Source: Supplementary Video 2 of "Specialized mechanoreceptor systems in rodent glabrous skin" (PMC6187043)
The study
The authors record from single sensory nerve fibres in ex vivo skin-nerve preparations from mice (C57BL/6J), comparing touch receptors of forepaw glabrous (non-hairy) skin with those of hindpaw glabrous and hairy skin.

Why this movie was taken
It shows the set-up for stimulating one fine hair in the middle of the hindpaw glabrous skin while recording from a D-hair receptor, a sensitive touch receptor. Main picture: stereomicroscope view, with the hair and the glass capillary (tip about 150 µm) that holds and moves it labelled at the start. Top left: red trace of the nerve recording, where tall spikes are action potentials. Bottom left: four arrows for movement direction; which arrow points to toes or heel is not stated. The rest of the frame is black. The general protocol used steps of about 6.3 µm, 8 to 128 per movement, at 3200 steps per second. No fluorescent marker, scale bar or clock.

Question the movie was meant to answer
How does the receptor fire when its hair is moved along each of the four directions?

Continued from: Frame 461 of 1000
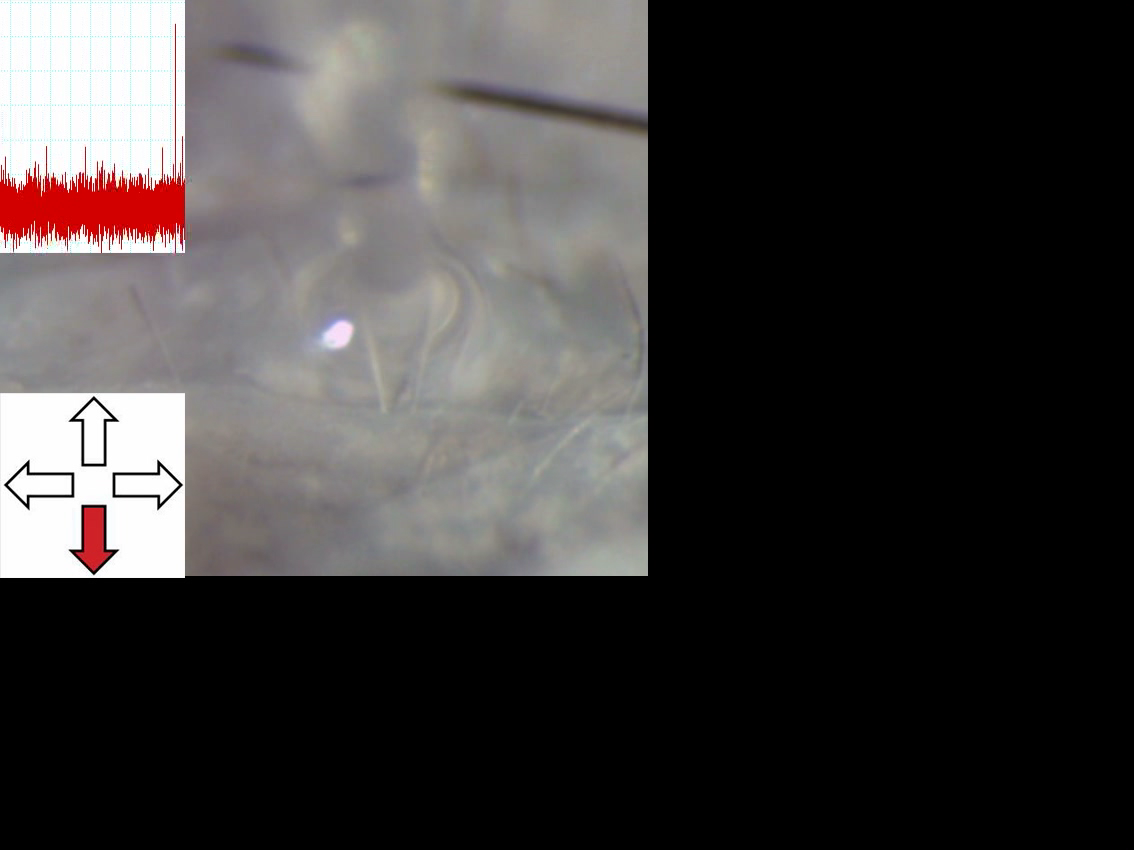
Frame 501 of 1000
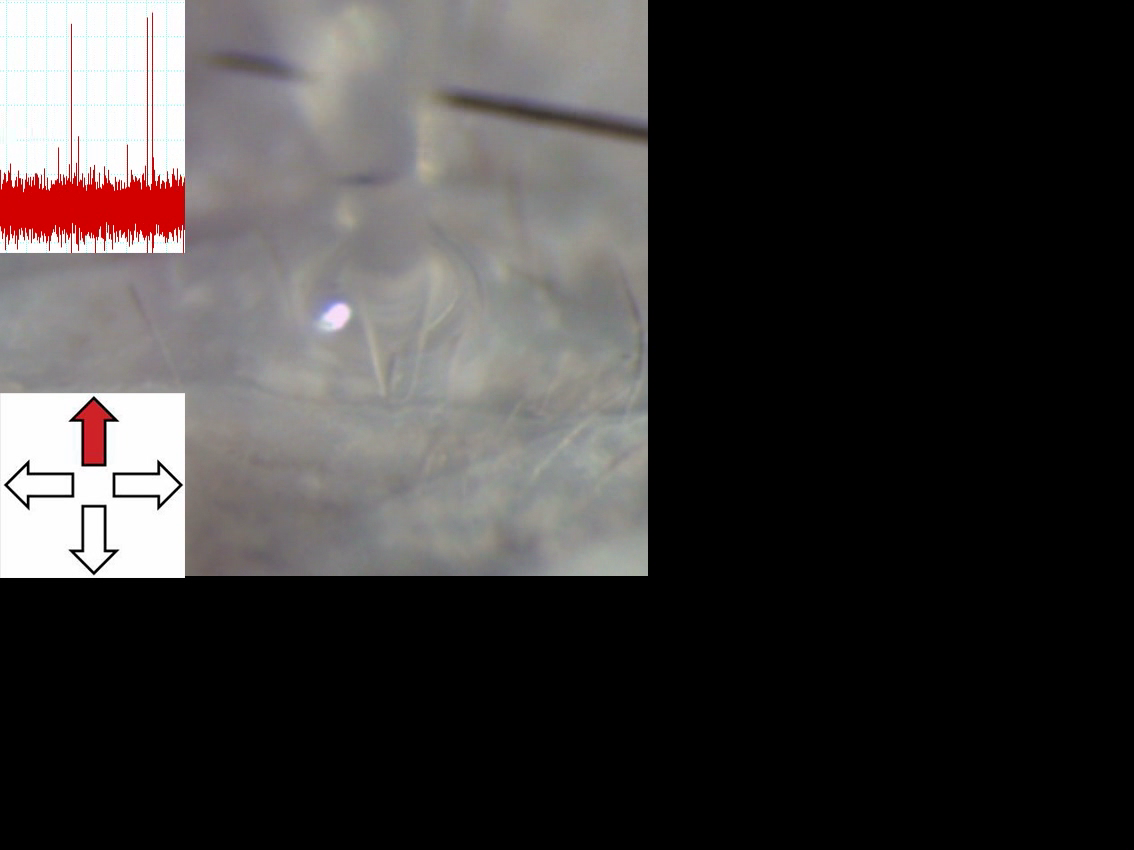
The D-hair receptor follows its lone spike with silence, then fires a close pair early in the reversal. The spike did not open a train: the capillary nearly stops beyond it and no tall spike appears during the hold, again fitting a motion detector. Once the opposite direction is marked, the pair appears after about a third of the way back, but firing stops while travel continues toward the starting position. The pair's height is close to that of the lone spike, so one fibre probably produced all three.

These two spikes come while the bend is being undone, which weakens unloading as a general explanation for silence. Probably the endings release or shift their strain in a brief step as the glass draws back along the shaft, opening channels that then close or adapt. Friction between hair and glass could let go in such a step, but no slip can be made out. Both directions on this axis so far give far fewer spikes than the first test, consistent with directional tuning but not separated from differences in speed or distance.

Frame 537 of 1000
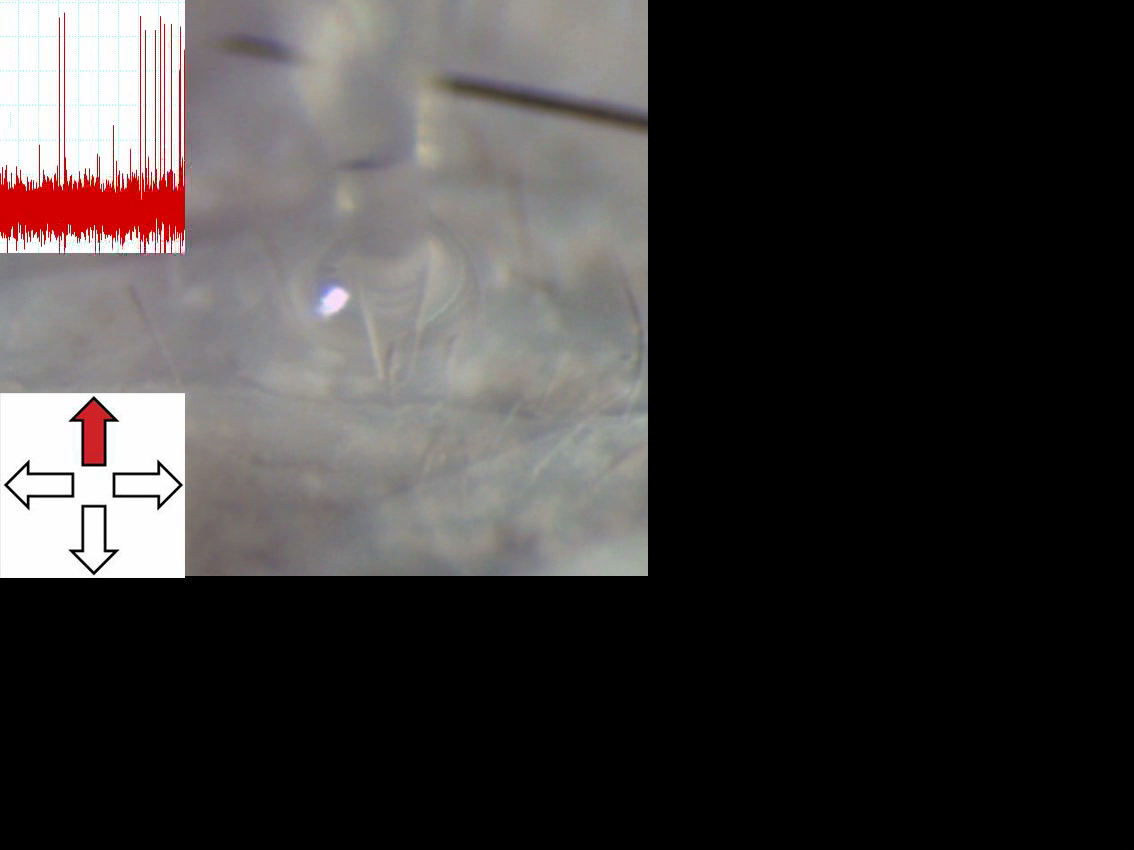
The D-hair receptor now answers this return movement with a sustained train. After the early pair it stays silent for a while, then fires about eight tall spikes in quick succession, with the newest still arriving at the leading edge of the trace. The train begins at about the moment the glass tip passes the position it held before any test, and it continues as the tip draws farther away from the skin.

The capillary does not speed up at this point, so faster movement is an unlikely cause. More likely the earlier travel unwound the previous displacement, and only travel beyond the starting position loads the follicle past threshold, with continuing motion reopening mechanically gated channels faster than they adapt. Drawing the glass up the shaft may pull on the follicle as well as tilt the hair; the view cannot separate the two.

My earlier judgement that both directions on this axis respond far more weakly than the first test was premature: this train already approaches the first burst. The opposite direction, with its single spike, remains the weak one. Whether firing stops when the hair stops is the next test.

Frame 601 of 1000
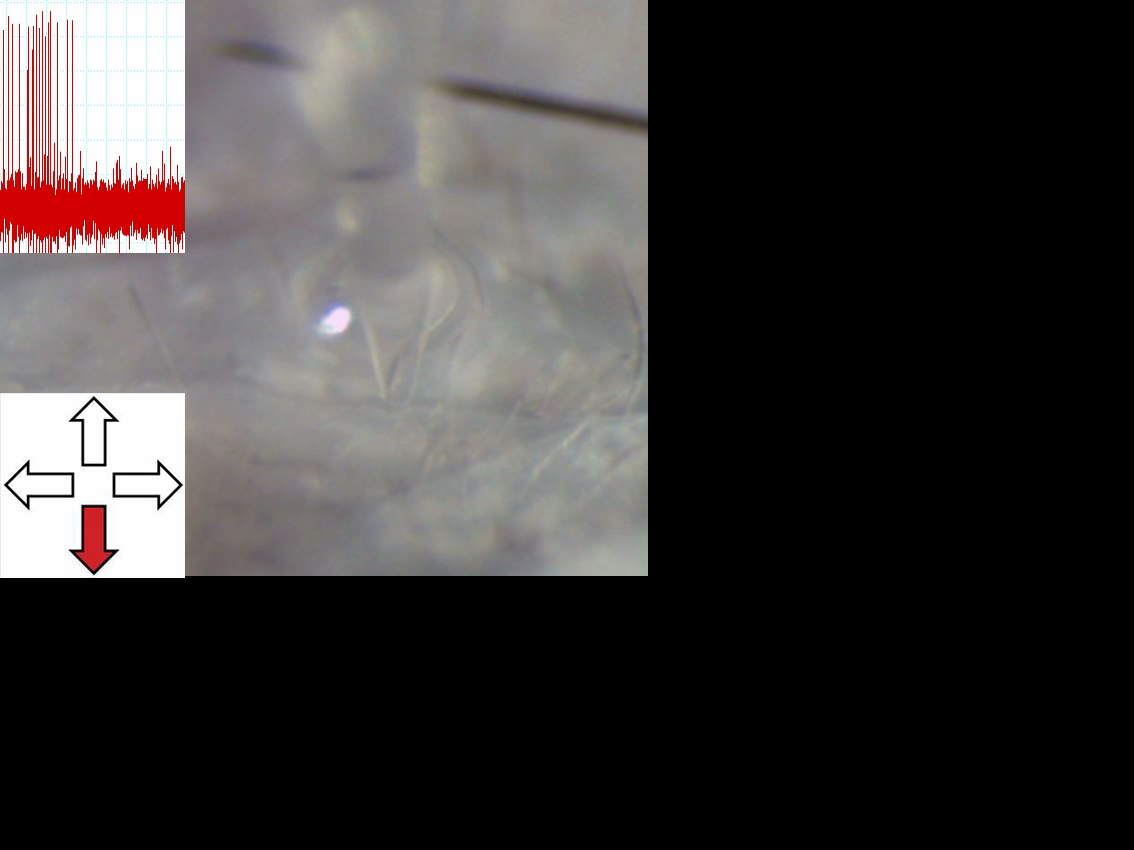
The D-hair receptor's train grows denser, then thins and stops as the movement ends, and the ending stays silent when its hair is moved back. The train totals about nineteen tall spikes, tightly packed in the middle, with two separate final spikes just before the capillary turns. It is longer than the first test's burst, so this direction is clearly effective. The thinning probably reflects adaptation of the channels or axon, slowing of the hair, or both; the stop again fits a motion detector, though there is little visible hold before the reversal.

The capillary has since retraced the whole stretch over which the train fired, passed its starting position and gone some way beyond, yet only small background peaks appear. Hair position alone therefore does not set firing; the direction of movement matters. Unloading can explain silence up to the starting position but not beyond it. There, directional tuning, or a threshold not yet reached on this side, fits better, and post-train fatigue could contribute. The early pair of the previous reversal does not recur, so turning around is not itself a reliable trigger.

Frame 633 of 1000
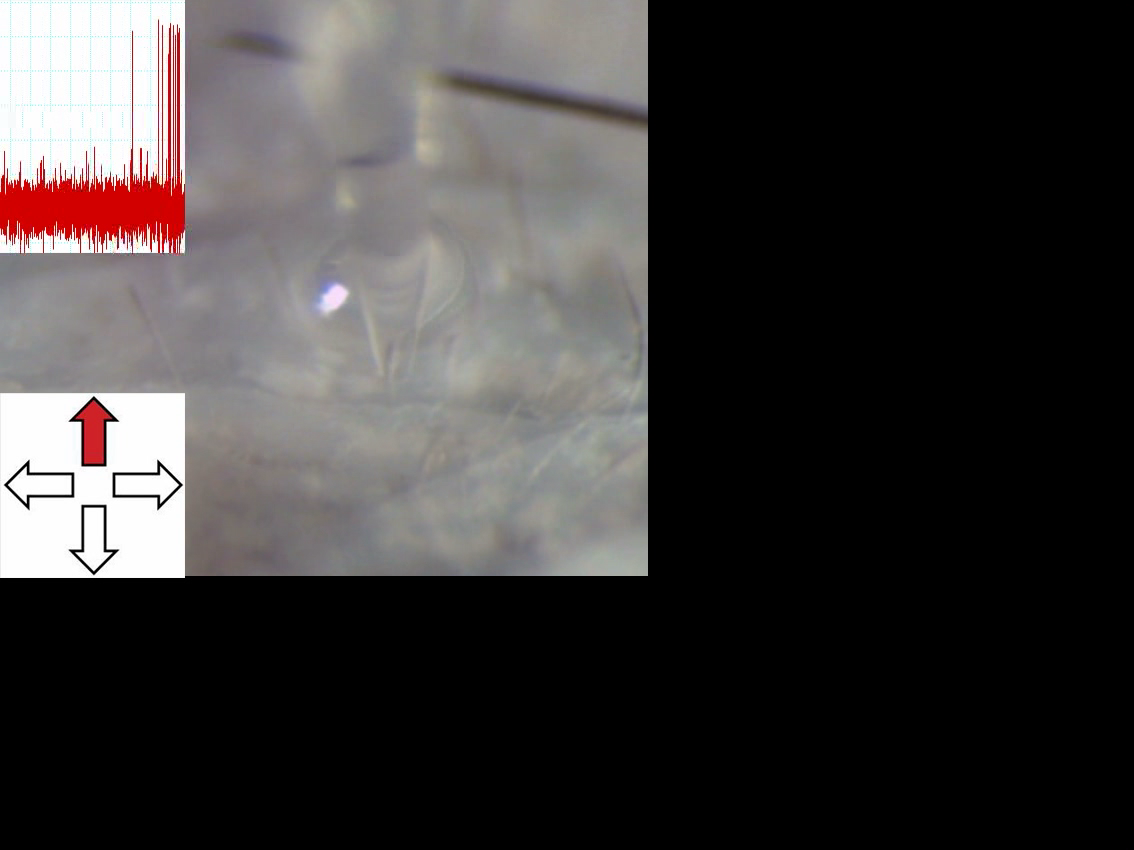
The D-hair receptor fires a second train when its hair is moved again in the direction that drove the last one, so the response repeats. The opposite movement ends in silence, with only background-sized peaks. A single tall spike then appears as the direction reverses, and after a short gap about ten more follow, crowding together at the newest end of the trace while the capillary keeps carrying the hair.

This sequence, an early response, a gap, then a train, resembles the previous movement in this direction, and the train again begins as the glass passes the position it held before any test. That repetition argues against fatigue as the main cause of the silence and for directional tuning along this axis: beyond the starting position this direction quickly brings the axon to threshold, while the opposite one, over a similar distance, did not. Before that point the follicle is probably being unloaded, which explains the gap. My last note dismissed the turn too broadly: twice now, reversing into this direction has produced early spikes.

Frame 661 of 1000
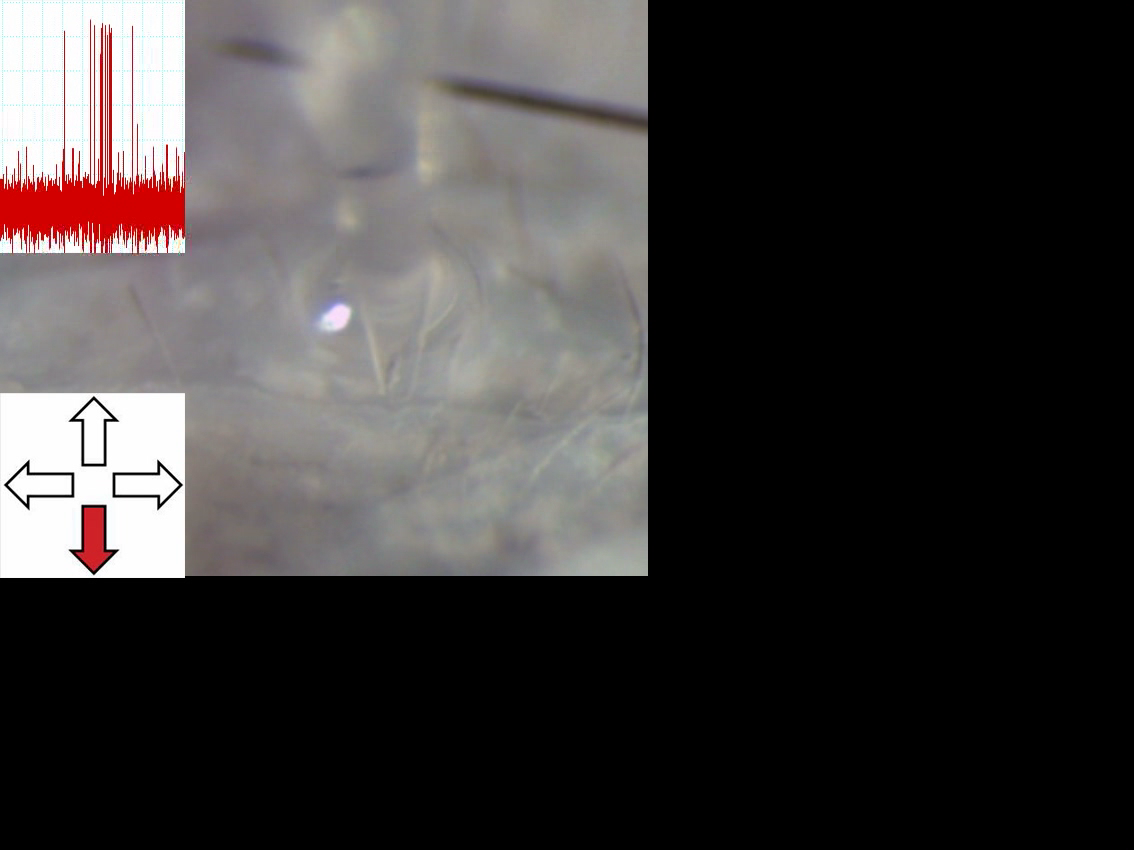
The D-hair receptor ends its second train as the hair comes to rest, and stays silent so far as the hair is moved back. No tall spike extends the group of about ten already seen, and the capillary hardly moves through the first half of this interval, so firing had essentially ended with the motion. This hold is clearer than the one after the previous train, and supports rapid adaptation: mechanically gated channels probably close or desensitise once strain stops changing.

One isolated tall spike does appear during the hold, before any visible return. Like the late spikes after the first test, it may reflect tissue creep or slight residual motion. The much shorter peak just after it could come from another fibre.

The movement then carries the hair through its starting position and some way beyond, with only background-sized peaks, repeating the asymmetry along this axis. Unloading can account for the first part of this silence only. Because the effective train had just finished, recent firing could still contribute, but directional tuning explains the repetition better.

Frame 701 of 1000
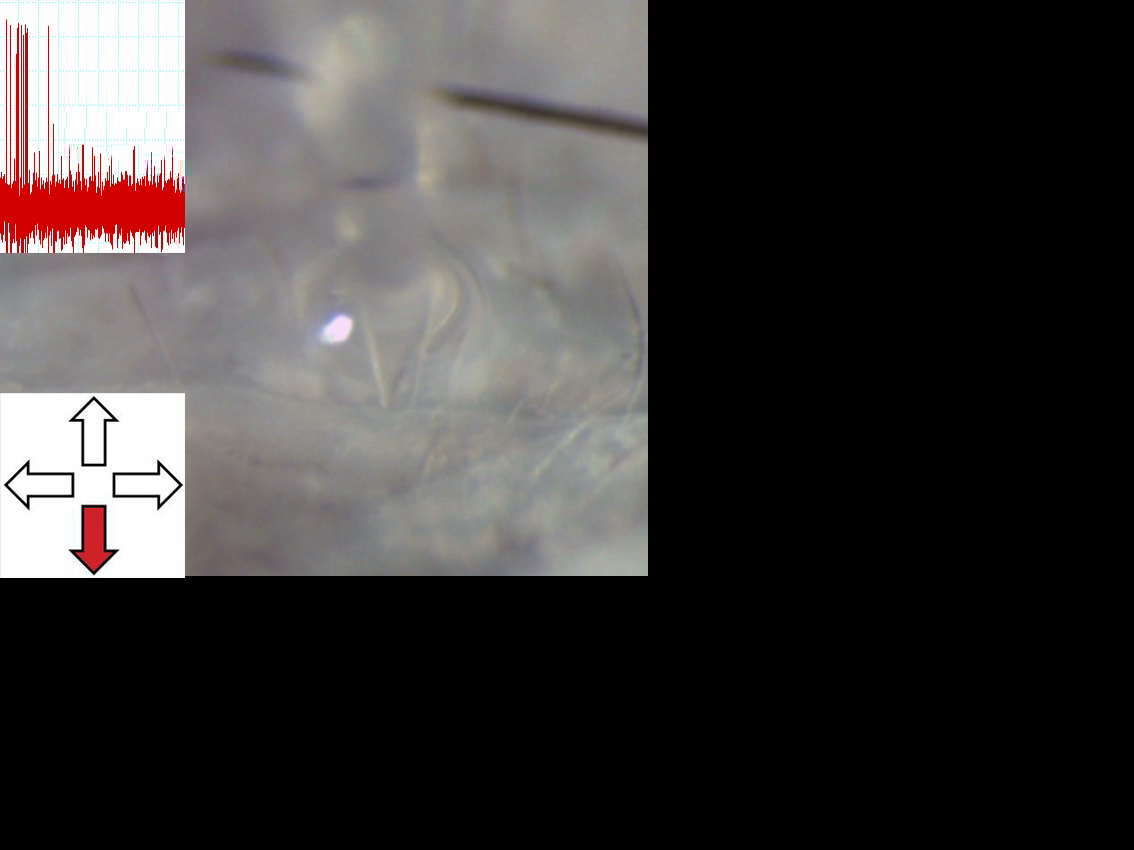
The D-hair receptor stays silent through a hold and the start of another movement in the same, so far ineffective, direction. The direction marker clears while the capillary is nearly still, already displaced to this side of its starting position. It then returns, and the hair soon moves farther that way, faster toward the end. The newly recorded trace contains only background-sized peaks, so neither steady displacement nor this new onset has brought the axon to threshold.

The pause helps separate explanations. The last train is now well past, so lingering fatigue is a less likely cause of silence. The absence of firing during this hold also shows that the isolated spike in the previous hold was not the start of sustained discharge. The hair is now moving away from its starting position, not back toward it, so unloading no longer explains the silence; weak sensitivity to this direction, with a high threshold, fits better. Its only response to this direction so far was one spike near the end of a larger displacement, so a late spike remains possible.

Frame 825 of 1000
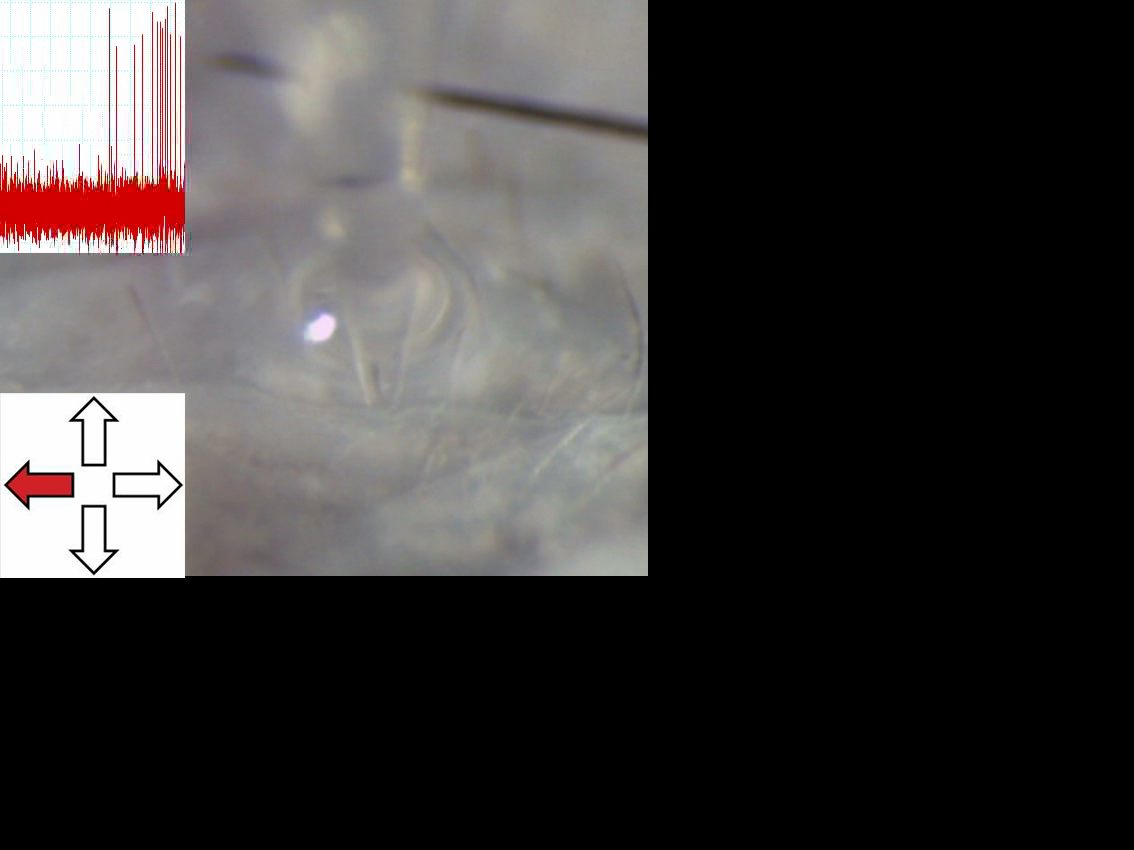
The D-hair receptor first shows little response to more movement along the same axis, then fires vigorously when its hair is carried again in the very first direction tested. The ineffective direction yields just one tall spike, again only at a large displacement, here beyond any reached before. The reversal, into the direction that drove both previous trains, yields none before the hair stops and is held in silence. This return stops well short of the position the glass held before any test. Both earlier trains began only once that position was passed, so the silence fits unloading without loading the other way and need not count against the direction itself.

Back in the first direction, spikes appear almost at the onset of movement: two, then two more, then about nine, increasingly crowded and still arriving as the hair leans over in the glass. The first burst was therefore not a one-off. It now starts earlier than in the first test, possibly because the hair is already displaced along the other axis and the follicle preloaded. More than one axis can excite this ending, arguing against narrow tuning.

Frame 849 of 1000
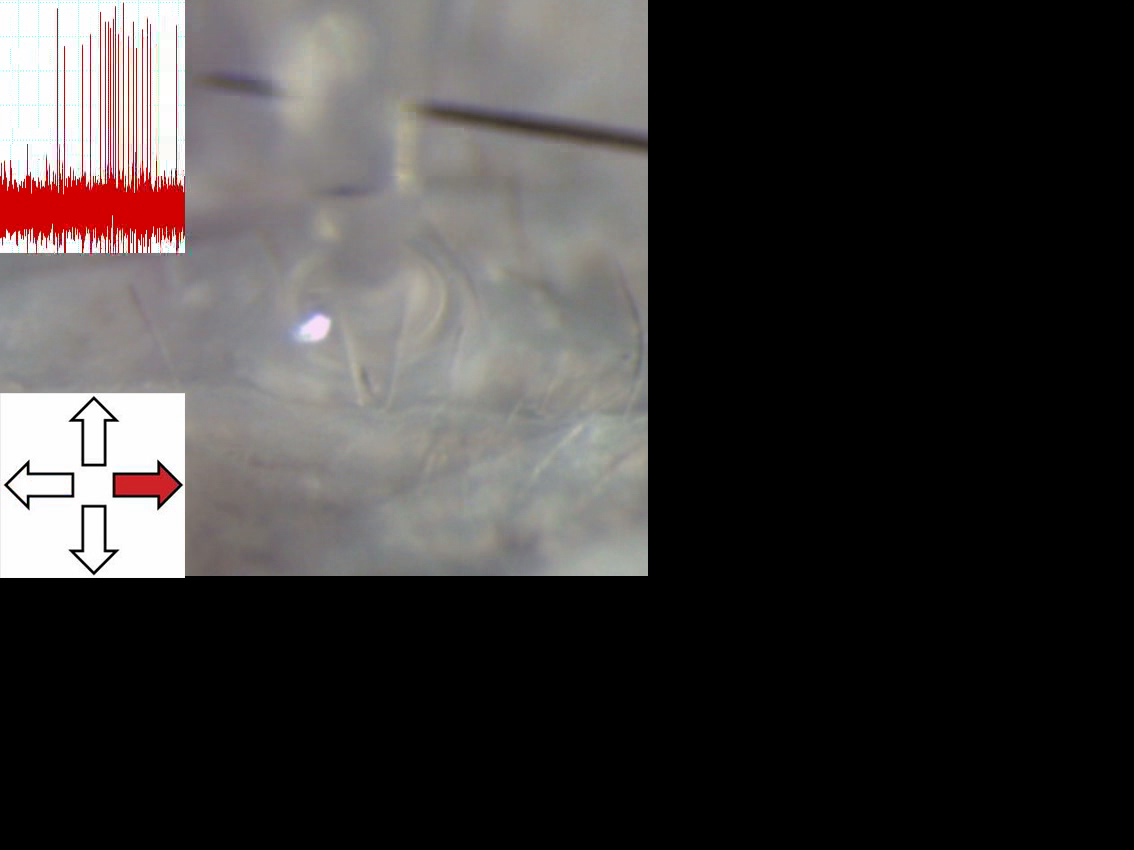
The D-hair receptor completes a train about as long as the largest one on the other axis and falls silent as its hair comes to rest, then fires once at the turn. About five more tall spikes bring the total to eighteen, against about a dozen when the same direction was first tested over a similar distance, and the last ones are more widely spaced than the crowded middle. Slowing of the hair or adaptation of the channels or axon could explain the thinning. The hair now leans clearly toward the direction of movement inside the glass, so its follicle is probably being levered. Once the capillary stops, no further spikes arrive although the hair stays displaced, so this axis again shows motion dependence.

The single spike appears just as the opposite direction is marked, before the capillary has visibly travelled back. Probably a small or fast first shift at the turn strains the endings briefly, as the earlier reversal spikes suggested, though a late spike during the hold is not excluded. It therefore cannot yet count as sensitivity to the opposite direction; that depends on whether firing continues once the hair moves back.

